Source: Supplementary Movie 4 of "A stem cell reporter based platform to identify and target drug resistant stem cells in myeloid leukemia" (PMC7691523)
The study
The authors use a mouse model of blast crisis chronic myeloid leukaemia (bcCML, driven by BCR-ABL and NUP98-HOXA9) to study leukaemia stem cells, and test what the surface protein syndecan-1 (Sdc1) does in these cells, including by shRNA knockdown.

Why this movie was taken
It models in culture how leukaemia cells behave near blood vessel lining cells. Mouse bcCML cells carrying a control shRNA (shCTRL; green, from the shRNA vector) were added to human endothelial cells (HUVECs; yellow, membrane or cell dye) on a fibronectin-coated polyacrylamide gel of 8 kPa, chosen to resemble bone marrow stiffness. HUVECs were activated with TNF-α about 24 h before. An SDF-1 chemoattractant gradient was set up along z. Live confocal imaging at 37 °C, 5% CO2; one panel. Coloured arrowheads (red, blue, yellow, white) were added by the authors to follow individual cells. Frame interval, duration and scale are not stated. The main text also cites this movie for Sdc1 knockdown cells, but its legend names only shCTRL.

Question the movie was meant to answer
How do control leukaemia cells behave over time on this gel, and how do they behave around the endothelial cells?

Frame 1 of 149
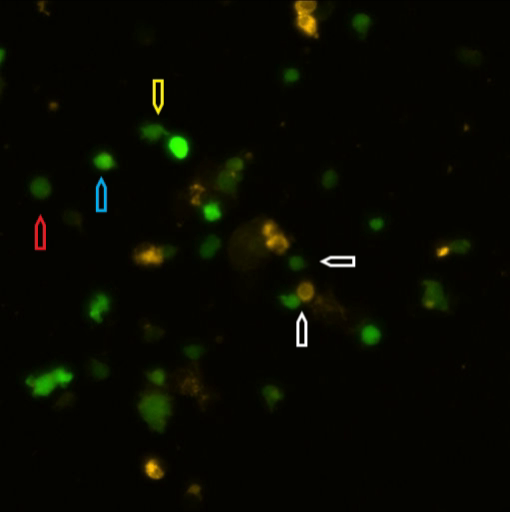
Blast crisis leukaemia cells depend on marrow niches, where stroma, matrix and vessel lining influence whether they stay, move or enter the blood. This culture rebuilds part of that setting: a gel of marrow-like stiffness, fibronectin for integrins to grip, and HUVECs activated by TNF-α, which in other work raises E-selectin, VCAM-1 and ICAM-1. SDF-1 normally signals through CXCR4 to polarise actin and activate integrins. Its gradient here runs along z, so directed migration could carry cells out of focus, and movement in the plane need not be chemotaxis. Syndecan-1, a heparan sulphate proteoglycan that can bind chemokines and cooperate with integrins, should be intact in these shCTRL cells, making this the baseline for adhesion and motility.

At the start, the leukaemia cells are scattered and varied. Many are round, including the outermost arrowed cell, suggesting weak spreading, while another arrowed cell is irregular and extends a thin process toward a very bright round neighbour, so it is probably already polarised. The HUVECs are sparse, rounded or patchily labelled rather than a continuous lining, so true transendothelial crossing cannot be tested here. One arrowed leukaemia cell abuts a round HUVEC with rim-like dye and another lies nearby; whether these contacts are adhesive or chance needs time to show.

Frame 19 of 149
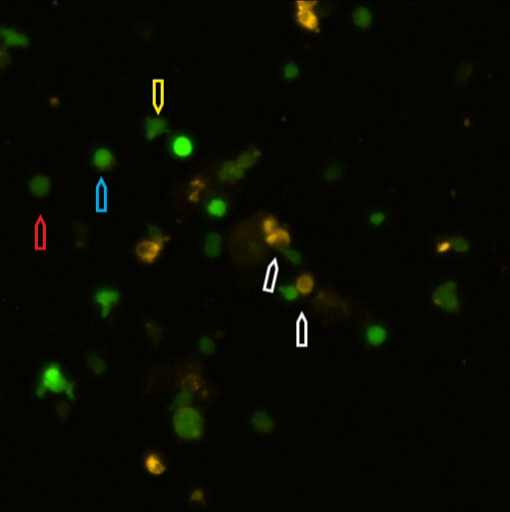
The control leukaemia cells are actively remodelling their surfaces, and one now turns its protrusion toward an endothelial cell. The upper white-arrowed cell first pushes a process away from the nearby HUVEC cluster, then replaces it with one on the cluster side, ending elongated and touching or nearly touching it. Its body barely advances, so this is repolarisation, probably Rac-driven actin assembly stabilised on one side by local adhesion or HUVEC-derived cues; random probing remains possible. The lower white-arrowed cell stays against its round HUVEC while its free side changes shape, making adhesion likelier than a passing touch.

Motility is uneven. The red-arrowed cell stays round and in place. The blue-arrowed cell also keeps its place, but it spreads a thin, fan-like process from one side (around frames 7–15), then draws most of it in: it probes without gaining traction. The yellow-arrowed cell reshapes without travelling. Lower down, a large leukaemia cell moves about one diameter, passing beneath a patchily labelled HUVEC with a smaller neighbour beside it, and a separate cell moves in another direction, which argues against bulk flow. Neither path establishes a response to SDF-1.

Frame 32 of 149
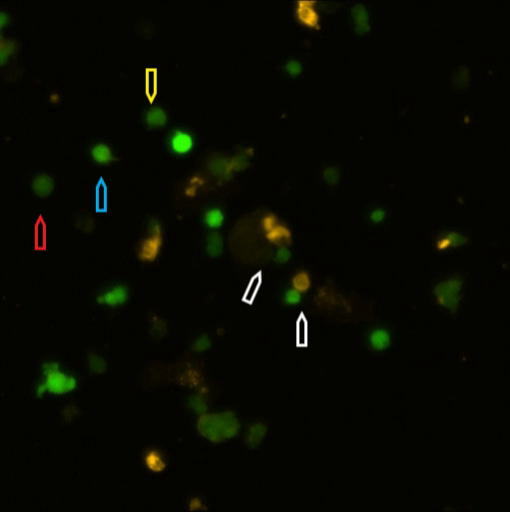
The upper white-arrowed cell now completes the step it had begun. Its elongated body shortens over the interval, the end far from the HUVECs draws in, and it finishes compact beneath the cluster. This fits a migration cycle in which a contact-side protrusion holds while actomyosin, probably under RhoA/ROCK control, retracts the rear. The lower white-arrowed cell also withdraws its free-side process and rounds up, yet stays against its HUVEC, so adhesion outlasts the change of shape. Neither cell shows crossing.

Polarity is temporary and independent between cells. The yellow-arrowed cell loses its process and rounds up while shifting slightly away from its bright neighbour, whereas the blue-arrowed cell keeps projecting and withdrawing small processes along one side of its edge, without travelling. The red-arrowed cell stays inactive.

The large leukaemia cell travels most of a diameter further past the patchy HUVEC with its small neighbour still close, which fits local wandering.

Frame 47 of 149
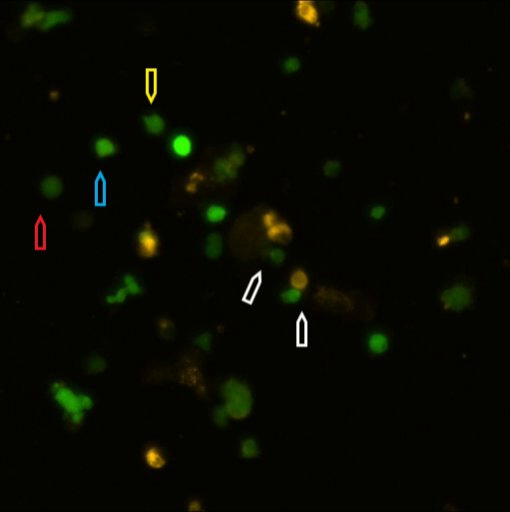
The control leukaemia cells keep cycling through protrusion and retraction, and one outside the arrowed set now engages an endothelial cell more closely. This cell sat at the tip of a strongly labelled HUVEC, then late in the interval shifts onto its body until the two signals overlap. It may be crawling over, under or partly into the HUVEC; one plane view cannot separate these, so this is not proof of crossing.

The lower white-arrowed cell again extends its free side while holding its HUVEC, strengthening the case for stable adhesion. The upper one stays compact but slips away a little, leaving a narrow gap below the cluster, so its contact is not continuous.

Below the blue-arrowed cell, an unarrowed leukaemia cell stretches into narrow, beaded lobes as it advances, probably through actin-driven extension and local actomyosin constriction. Lower down, a bright multilobed cell travels about one diameter while remodelling. The blue-arrowed cell draws in its process, the yellow-arrowed one regrows a process opposite its movement, perhaps a trailing tail, and the red-arrowed cell slides about half a diameter over the gel while round, so passive movement is possible. The large cell and its small neighbour turn around each other, suggesting attachment.

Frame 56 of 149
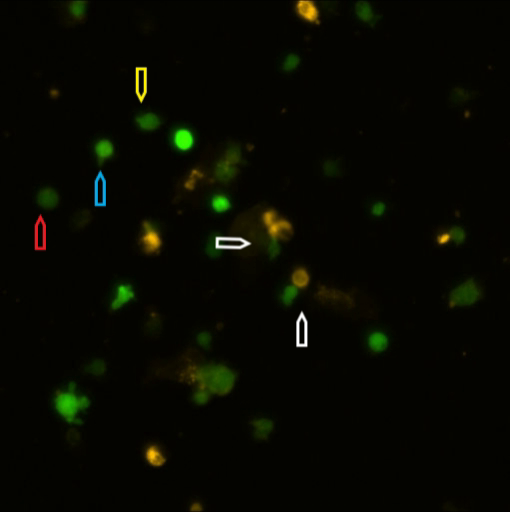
The upper white-arrowed leukaemia cell starts a new migration cycle and reaches back to the endothelium. From a compact shape just below the HUVEC cluster it puts out processes at both ends, then keeps the one that meets the cluster's edge, and its body follows only slightly. Repeated extension toward one side favours local adhesion or a HUVEC-derived cue over random probing, though neither is proven and no crossing is visible. The lower white-arrowed cell shifts part-way around its HUVEC while elongating away from it, so the contact holds but can slide.

The large leukaemia cell and its small neighbour travel together onto the patchy HUVEC's edge, keeping their relative positions, which strengthens the case for attachment.

The blue-arrowed cell's thin process swings round its edge with little body movement, suggesting polarity that rotates without traction. The red-arrowed cell slides about two-thirds of a diameter across the gel while staying round, with no visible protrusion; weak attachment and passive displacement fit better than crawling. The yellow-arrowed cell elongates and edges toward its process, so that process was probably not simply a tail. The beaded cell contracts into a compact body, plausibly by actomyosin.

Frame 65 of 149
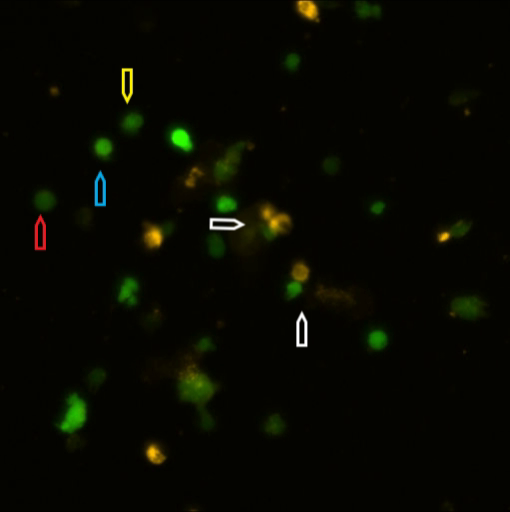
The upper white-arrowed leukaemia cell now follows its protrusion. Its body closes on the HUVEC cluster, partly overlaps the lower edge, and compacts there, completing a second extend-and-contract cycle toward the same side. That favours contact-stabilised traction, although one plane cannot distinguish crawling over or under from crossing. The lower white-arrowed cell rounds up but keeps its endothelial contact.

Other contacts reorganise. A leukaemia cell that overlapped a strongly labelled HUVEC, probably the one noted earlier, emerges along its side, so that overlap was not stable internalisation. The large cell shifts onto the patchy HUVEC while its small neighbour trails by a narrow link; adhesion or a cytoplasmic bridge could explain this.

The yellow-arrowed cell moves away from its bright neighbour, briefly trails a process, then rounds up, consistent with rear retraction. The bright neighbour later protrudes, while the blue-arrowed cell loses its process without travelling. A multilobed cell lower down draws its lobes into one elongated body, plausibly through cortical contraction. The red-arrowed cell stays round.

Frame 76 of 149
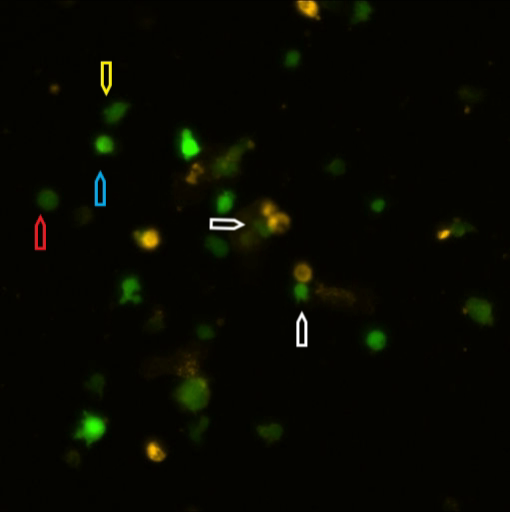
The leukaemia cells show that contact does not mean being fixed in place. The lower white-arrowed cell slides round its HUVEC from one flank to directly beneath while staying attached, and the upper one shifts along the edge of its cluster. Such sliding fits adhesions that continually form and release.

At a strongly labelled HUVEC nearer the blue-arrowed cell, a leukaemia cell merges into the endothelial signal, then leukaemia signal reappears on the opposite side. If it is the same cell, it probably crawled over or under.

The small cell's link to the large leukaemia cell thins and disappears; the small cell rounds up, then elongates separately, favouring a transient tether over a lasting bridge.

Two cells turn shape change into travel. The yellow-arrowed cell advances nearly one diameter with a tapered rear, and the multilobed cell moves about two-thirds of a diameter while pushing out and drawing in short processes. The red- and blue-arrowed cells remain round, with little displacement.

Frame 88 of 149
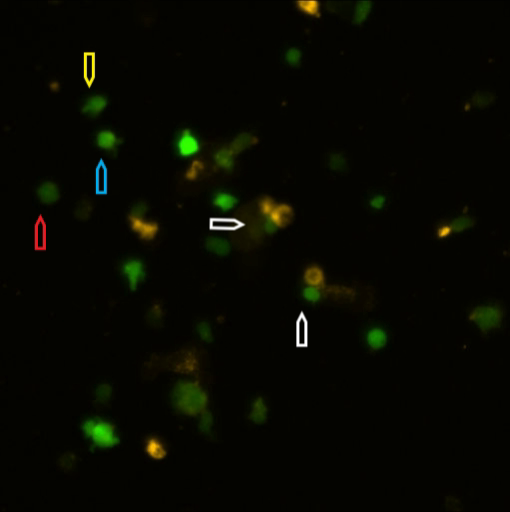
The leukaemia cells now appear to move, or move with, the endothelial cells they touch. The lower white-arrowed cell and its round HUVEC travel together well over half a HUVEC diameter toward the spread HUVEC, keeping contact while nearby cells stay put. This rules against bulk drift and supports real adhesion, though which partner pulls is unclear, and the spread HUVEC could be drawing both in. The upper cell slides back along its cluster's lower edge, reversing its earlier direction, with no demonstrable crossing.

The strongly labelled HUVEC changes from a compact to a bent, lobed shape as dim leukaemia signal emerges beside it. The leukaemia cell may be deforming it, or the HUVEC may be contracting or dying.

Just below, a lobed leukaemia cell gathers its processes into one trailing stalk and advances toward that HUVEC, consistent with front-rear polarity turning shape change into traction. The yellow-arrowed cell travels about one diameter further from its bright neighbour, which retracts its own protrusion. The blue-arrowed cell regrows a process but, like the round red-arrowed cell, barely moves.

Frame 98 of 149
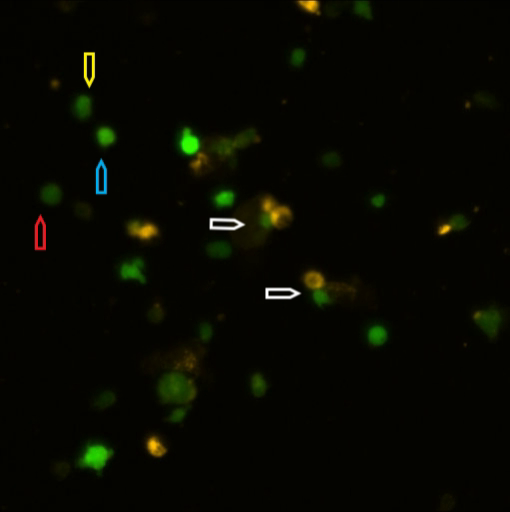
The leukaemia cells continue to exchange one endothelial contact for another. The lower white-arrowed cell slides from beneath its round HUVEC toward the end of the spread HUVEC, elongating until it touches or nearly touches both. The round HUVEC shifts too but gains no ground in that direction, so here the leukaemia cell probably does the moving, through adhesions that release behind and form ahead. The upper one edges round its cluster onto the flank; neither shows crossing.

The bent HUVEC becomes compact again as leukaemia signal overlaps one end. This reversal favours deformation or contraction over death, though over, under or inside remains unresolved.

The large cell moves further along the patchy HUVEC's edge. Its small neighbour stretches out, then shortens and swings beneath it, suggesting renewed attachment.

The multilobed cell lower down spreads sideways, travels most of a diameter and compacts, again turning its remodelling into traction. Conversely, the stalked cell near the bent HUVEC branches again without advancing: its polarity was brief. The yellow- and blue-arrowed cells round up; the red-arrowed one stays round.

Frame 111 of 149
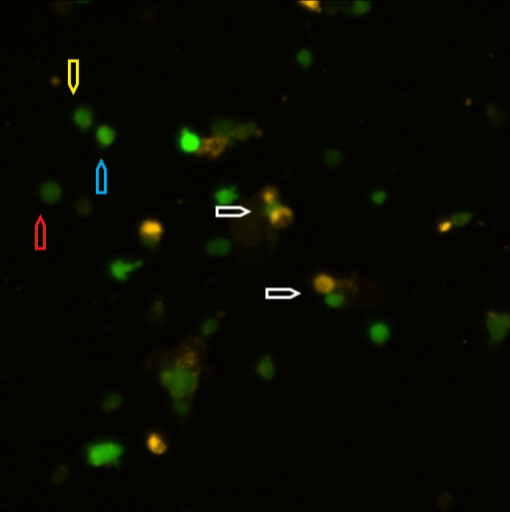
The upper white-arrowed leukaemia cell now wedges between endothelial cells rather than only skirting them. It leaves the cluster's flank and narrows into the space between the larger round HUVEC and the smaller round HUVEC or lobe beside it. As it enters, the two part by about a third of the larger one's diameter, and the smaller one does most of the moving, which suggests the leukaemia cell pushes it aside. In other systems leukocytes squeeze between endothelial junctions in this way, but an isolated pair is not a sealed lining, so this is insertion, not proven crossing. The lower white-arrowed cell and its round HUVEC again shift together toward the spread HUVEC, supporting an adhesion that transmits force.

At the strongly labelled HUVEC, the overlapping leukaemia cell reappears at one end and swings beneath it as the HUVEC compacts, which argues against stable internalisation. Endothelial cells move too: a patchy HUVEC slides against the very bright leukaemia cell while a dim leukaemia neighbour shifts aside.

The large cell moves further onto its HUVEC, becoming irregular, with its small neighbour close behind. The multilobed cell protrudes, then its body follows. The stalked cell regathers a single process and moves opposite it. The yellow-arrowed cell nears the stationary blue-arrowed one; the red-arrowed cell remains round.

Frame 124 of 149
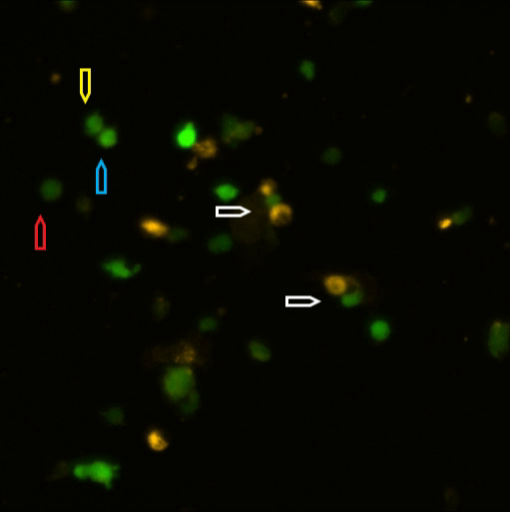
The leukaemia cell beneath the lower white arrow now seems to lead its endothelial partner. It and the round HUVEC shift together over the spread HUVEC, but the leukaemia cell goes about half as far again and ends up against both. Ahead of them the spread HUVEC's granular signal bunches into a short loop. This favours the leukaemia cell pulling, though contraction of the spread HUVEC could draw in both. The upper cell pushes deeper between its two HUVECs, which part further, and for a few frames (about 118–122) it extends a process out of the far side of the gap. That is the closest approach to passage so far, but the cell stays between them, so crossing is not proven.

At the strongly labelled HUVEC, the leukaemia cell swings from beneath to one end while the HUVEC elongates toward it, again suggesting mechanical coupling. The patchy HUVEC beside the very bright cell rounds up and sheds or retracts a small piece. The large cell also rounds and overlaps its HUVEC less, as its neighbour slides to its flank.

The multilobed cell travels most of a diameter, pushing out small rounded lobes, possibly pressure-driven blebs. The stalked cell bends into a crescent with little advance. The yellow-arrowed cell moves into contact with the round blue-arrowed one, which has barely moved; the red-arrowed cell stays inactive.

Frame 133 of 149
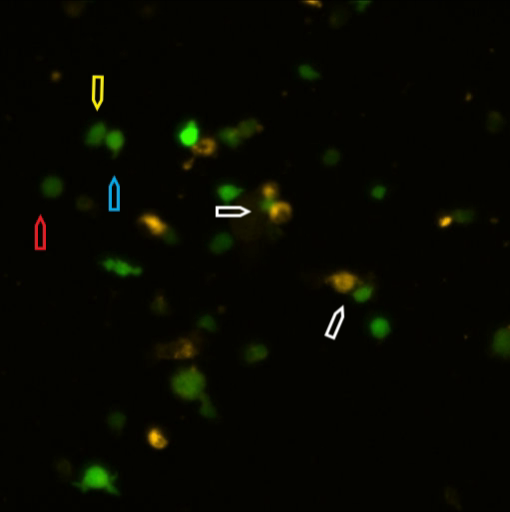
The upper white-arrowed leukaemia cell backs partly out of the gap between its two HUVECs. It shifts to their outer flank on the side it entered from, and the HUVECs draw closer again, so the insertion was a reversible probe, and these frames do not support crossing. The lower white-arrowed cell and its round HUVEC again advance together, with the leukaemia cell in front. The spread HUVEC's granular signal, which lay ahead of the pair, now shrinks in front and appears as a strand behind the round HUVEC. Either the pair has moved across the spread cell, or that cell is contracting around them; the round HUVEC's tapered look comes largely from this strand.

The blue-arrowed cell, long stationary, moves a little after contact with the yellow-arrowed cell, which presses further round it. The blue-arrowed cell's process grows on its free side, suggesting a push or contact-induced polarity.

The large leukaemia cell leaves its patchy HUVEC, while its small neighbour stretches ahead on a narrow link, so that pair outlasts this endothelial contact. The multilobed cell pulls in its lobes, rounds up, then extends thin spikes, probably actin-bundled processes rather than more blebs. The stalked cell straightens without advancing; the red-arrowed cell stays inactive.

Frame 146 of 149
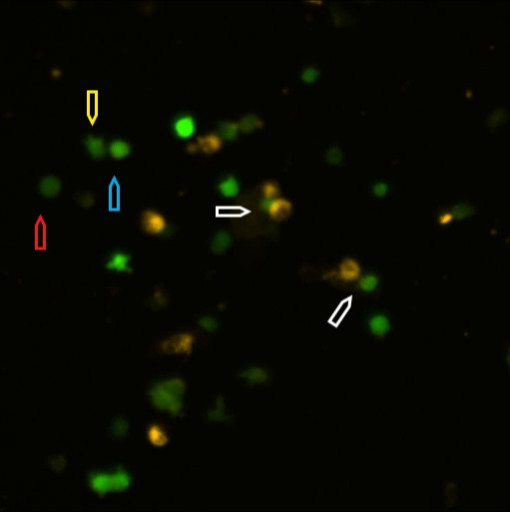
The multilobed control leukaemia cell splits its cytoplasm between two lobes, most likely without dividing. From the round, spiky shape one small rounded bleb swells at its edge (frames 137–141) and takes up almost half of the cell's signal while the main body shrinks and the total hardly changes. The neck between them is narrowest at 141–142, then widens again. In cytokinesis a central furrow would deepen; a bleb filled by pressure from actomyosin contraction, as described for amoeboid cells (PMC9337749), fits better, although there is no DNA marker.

The lower white-arrowed cell and its HUVEC move together again, touching or nearly touching. The HUVEC rounds, and the strand behind it persists, either under tension or as dye left by the spread HUVEC. The upper cell stays on its cluster's flank without crossing. The blue- and yellow-arrowed cells shift together by over half a diameter; the blue-arrowed cell moves in the direction of its process, then withdraws it, consistent with protrusion-led movement, though pushing may contribute.

The large cell becomes irregular and leaves its small neighbour behind, so that link proved temporary, and the patchy HUVEC it left becomes more compact. The patchy HUVEC beside the very bright cell draws its small piece back, favouring retraction over shedding. The red-arrowed cell remains inactive.

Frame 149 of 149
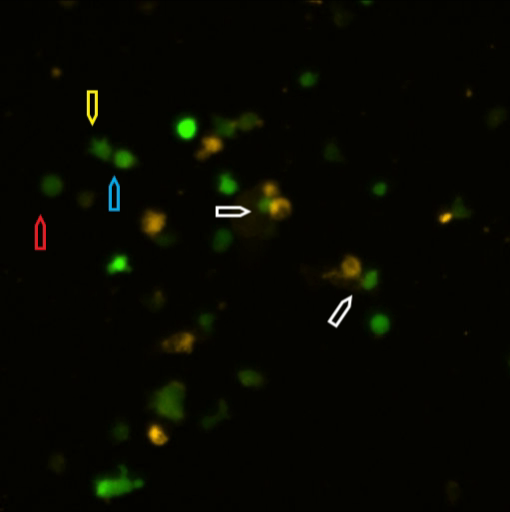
The multilobed cell ends the movie as one cell. Its two-lobed outline gives way to one elongated body with a fine process on one side and a small knob at the end, so no daughters separate and the cytoplasm has flowed back into a single body. That fits a cell that constricted and re-extended, though without a DNA marker an aborted or incomplete division cannot be fully excluded.

The blue-arrowed cell moves about half a diameter further and regrows a process in that direction. The yellow-arrowed cell follows, narrowing as it keeps touching or nearly touching, so pushing now seems less likely than two motile cells moving together. The lower white-arrowed cell elongates along its HUVEC, which keeps its trailing strand, while the upper one holds its cluster's flank. The red-arrowed cell stays round.

Overall, these control cells remodel and move unevenly, forming endothelial contacts that can last, slide or transmit force. One plane demonstrates neither crossing nor SDF-1-directed migration, and without knockdown cells here, Sdc1's contribution cannot be judged.

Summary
Control leukaemia cells migrate by protruding, gripping, then retracting the rear, probably through actin and actomyosin, with adhesions to fibronectin or endothelial cells converting shape change into traction. Behaviour varies between cells. The upper white-arrowed cell repolarises toward a HUVEC cluster (frame 19), drops back a little (47), re-contacts it (56–65), slides round it, wedges between two round HUVECs (111–124), then backs out (133). The lower one stays against its round HUVEC for almost the whole movie, and the HUVEC travels about two and a half of its diameters between frames 65 and 149. The yellow-arrowed cell leaves its bright neighbour, meets the blue-arrowed cell by frame 124, and both then move. The multilobed cell is one of the farthest travellers; its two-lobed shape (141–146) grew from a bleb and closed up again, so it probably did not divide.

Isolated HUVECs and particles share a slow image drift of about two leukaemia-cell diameters, which must be subtracted. Relative to the gel, the red-arrowed cell, which the authors class as static, slides over one diameter between about frames 27 and 59 while staying round, then holds its place. It is probably loosely attached at first. Real times cannot be given because the frame interval is unknown.

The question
The movie answers this partly. Control cells are active but heterogeneous: they remodel, pause and wander (47, 88, 124). Around HUVECs they form contacts that slide, are exchanged or transmit force. The clearest evidence is the lower white-arrowed cell, which moves from one side of its HUVEC to the other while both travel (47, 88, 124, 149), with little change in the distance between them until late, beyond the shared drift. The upper cell shows reversible insertion: the gap between its HUVECs roughly doubles as it enters and partly closes as it leaves (98, 124, 133). Neither demonstrates transendothelial crossing: the HUVECs form no lining, and one plane cannot separate over, under and inside. SDF-1-directed migration along z is not visible. Without knockdown cells, Sdc1's role cannot be judged.

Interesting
Relative to the gel, 17 of 20 leukaemia cells followed end up displaced the same way along one axis, from a fraction of a diameter to several (1, 149). A sideways component of the gradient, slow medium flow or loosely held cells lagging behind a creeping gel could explain this; the farthest cells moved well beyond the drift itself. Confidence is moderate in the bias, low on cause. Repeats without SDF-1, with the chamber turned, and with inert beads would separate these.

A large leukaemia cell, far from the main HUVEC cluster, carries a patch of endothelial-dye signal on its edge, and the patch turns with the cell (32, 47, 88, 124). It may have captured membrane or debris, as blood tumour lines can by trogocytosis (PMC4371622), or a fragment or autofluorescence may explain it. Confidence is moderate that they move together and low on mechanism. Z-stacks with human CD31 staining, and dye-free controls, would test this.

The blue-arrowed cell projects processes from the start but holds its place on the gel until the yellow-arrowed cell touches it, then travels with it (111, 124, 149). Contact could induce polarity, or the timing could be chance. Confidence is low from one pair. Tracking many encounters, with actin reporters, would help.

Spread or patchy HUVECs near leukaemia contacts become compact (124, 149). Beside the lower pair, the spread HUVEC's granular signal passes from in front of the round HUVEC to a strand behind it (117–133), so the strand is probably the spread cell's remains, and that cell may be drawing the pair in. Leukaemia traction, TNF-α-driven contraction or endothelial death could also contribute. Confidence is moderate on the shape change, low on cause. HUVEC-only controls, traction microscopy, ROCK inhibition and a death marker would separate these.

